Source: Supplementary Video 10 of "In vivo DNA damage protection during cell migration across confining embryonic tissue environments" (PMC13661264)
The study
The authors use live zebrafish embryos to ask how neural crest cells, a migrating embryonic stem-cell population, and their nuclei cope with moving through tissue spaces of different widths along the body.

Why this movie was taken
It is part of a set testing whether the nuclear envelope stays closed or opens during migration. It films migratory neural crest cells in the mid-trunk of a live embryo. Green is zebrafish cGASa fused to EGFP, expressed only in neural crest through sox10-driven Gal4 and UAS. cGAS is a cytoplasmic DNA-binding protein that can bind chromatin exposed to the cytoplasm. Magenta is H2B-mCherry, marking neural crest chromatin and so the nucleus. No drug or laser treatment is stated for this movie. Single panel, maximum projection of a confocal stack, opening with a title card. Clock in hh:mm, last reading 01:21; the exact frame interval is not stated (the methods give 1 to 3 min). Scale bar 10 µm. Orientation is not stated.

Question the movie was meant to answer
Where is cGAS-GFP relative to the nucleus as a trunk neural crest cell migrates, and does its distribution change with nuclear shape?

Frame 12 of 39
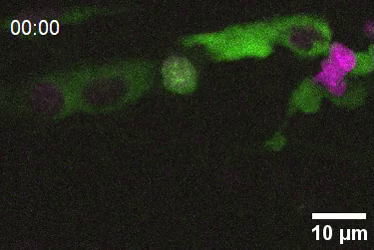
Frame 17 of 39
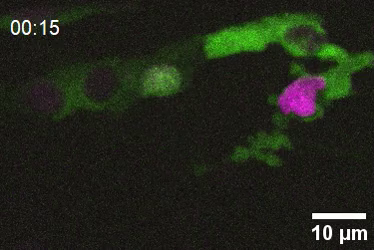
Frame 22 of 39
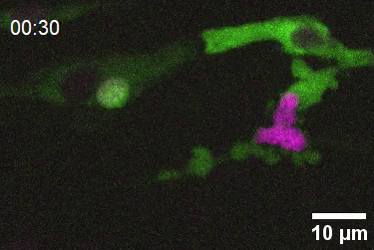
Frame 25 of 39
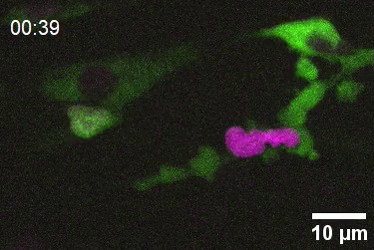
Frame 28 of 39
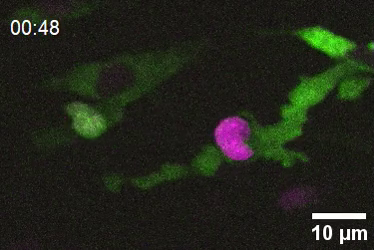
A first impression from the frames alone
One migrating crest cell keeps cGAS throughout its nucleus while its neighbours exclude it. Seen: cGAS overlaps H2B across this whole nucleus from 00:00 to 01:21 through round, pinched, bilobed, pear and spindle shapes. The clearly visible neighbouring nuclei stay dark for cGAS. Its trailing cytoplasm, when visible, is dimmer than the nucleus, so the nucleus is enriched and not just overlaid. The state therefore looks all-or-none between cells and stable for at least 81 minutes. Known: cGAS binds nucleosomes, and in other systems it can reach chromatin at mitosis or through a rupture. Inference: the cell may carry the memory of an opening before filming, a recent division, or a difference in nuclear export or cell identity. The background predicts none of these for an untreated trunk cell.

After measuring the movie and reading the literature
One crest cell keeps a DNA sensor inside its nucleus
In one zebrafish movie, 1 of 5 migrating or neighbouring crest nuclei that could be scored carries the tagged DNA sensor cGAS throughout the nucleus from first frame to last, while the other 4 keep it out; why is unknown.

What is untested comes first: no division, rupture or reporter control can be examined for this cell, and Extended Data Fig. 4e,f, which shows the experiment, was not available to open. The finding is a state in one cell; its cause is inference.

cGAS is a DNA-binding protein expected to sit in the cytoplasm and to mark chromatin when the nuclear envelope opens. In this movie 4 of 5 scorable crest nuclei exclude it. The fifth is full of cGAS-EGFP from the first recorded frame and stays so for 81 minutes while it goes from round to pinched, bilobed and spindle-shaped.

Nuclear green is 94-134 units. The cell's own cytoplasm, measurable in four late frames, gives a nuclear to cytoplasmic ratio between about 2.1 and 8.1; three negative cells measured the same way give 0.06-0.26. The signal fills the nucleus without a rim at the two frames profiled. H2B is truly present, and its bleed-through cannot explain the green, because the nucleus with the strongest H2B has almost none.

cGAS relative to H2B is roughly steady (3.25-4.59), with its highest values at frames 37-38, where masks clip and H2B dims. Fine texture in the two channels agreed in 21 of 28 frames at r of 0.3 or more, but was near zero in three. Chromatin binding is likely, not proven.

What made this cell different happened before filming. I favour loading at the last mitosis and retention on chromatin, at about 50%. Elsewhere cGAS moves to chromosomes when the envelope breaks down and can be tightly held by chromatin. Against this, no positive sister is seen, the negative neighbours must also have divided, and one of those studies finds interphase cGAS mostly cytoplasmic. Earlier rupture, altered transport and a reporter fault remain open. The first reader's 'all-or-none' rests on one positive cell.

The source text says the reporter did not reveal ruptures and cites this movie; the response to referees says none of three reporters did. No passage I read mentions the positive nucleus. This does not refute the paper: no rupture or new focus is seen here. It does mean nuclear cGAS alone should be read with care in this line.

The nearest known result is in mouse fibroblasts, where tagged cGAS is nuclear in some cells and cytoplasmic in others. What is left as new is one such cell in a living embryo, followed through strong nuclear deformation. Tracking from before division, with photobleaching and a DNA-binding-dead cGAS, would settle the cause.

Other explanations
1. Envelope rupture before filming, cGAS then spread over all chromatin (about 20%). For: the reporter reaches laser ruptures in this system (source text). Against: a rupture usually gives a local focus; none was seen by eye. Foci were not scored with a detector. Not excluded.
2. Different nuclear transport, cell identity, stress or early death (about 15%). For: two states in one field. Against: the cell moves and reshapes normally with no visible condensation. Not tested.
3. Reporter fault in that cell: cleaved fusion, or nls-emGFP carried over (the Methods sentence on making the cGAS line names the nls-emGFP plasmid, possibly a text slip) (about 10%). For: nls-emGFP is strongly nuclear. Against: Video 7 looks smooth where this is granular, but that display is saturated and the comparison was by eye. Not excluded.
4. Display, bleed-through or projection overlap (about 2%). Against: filled profile, dimmer own cytoplasm, bright-H2B nucleus without green. Single z planes are not available.
The rest (about 3%) is unassigned.

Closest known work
Nearest: PMC9617480 (opened at passages). In mouse fibroblasts cGAS-sfCherry was preferentially nuclear or cytoplasmic in different cells; nuclear cGAS barely recovered in FRAP over 360 s and did not gather at laser ruptures. Same: two states between cells. Left as new: one such cell among five in a living embryo, zebrafish cGASa, seen through migration and strong nuclear deformation for 81 min.
PMC6927687 (opened at passages): endogenous cGAS almost exclusively nuclear and tightly tethered; GFP-cGAS mostly nuclear. Differs: nearly all cells nuclear.
PMC7186227 (opened at passages): cGAS mostly cytoplasmic in interphase, on chromosomes from prophase to telophase. Differs: no lasting nuclear pool in passages read.
PMC8270980 (opened): commentary on cytosolic, nuclear and mitotic cGAS.
PMC8171060, PMC7518249, PMC9894866: abstracts only.

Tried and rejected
Bleed-through in either direction (rejected). Cytoplasmic shell in the projection (not supported: filled profile at two frames, dimmer own cytoplasm). High H2B driving the signal (rejected: the brightest H2B nucleus excludes cGAS). Shape-driven entry or loss (no consistent change; a rise in green/H2B at frames 37-38 is unresolved because masks clip and H2B falls). Repeated frames (none). Onset or division in the movie (none seen). A ring measure around the nucleus (ring median 21-58) mixes in other cells' cytoplasm and was not used for N/C. A general frequency of positive cells cannot be estimated from 1 of 5.

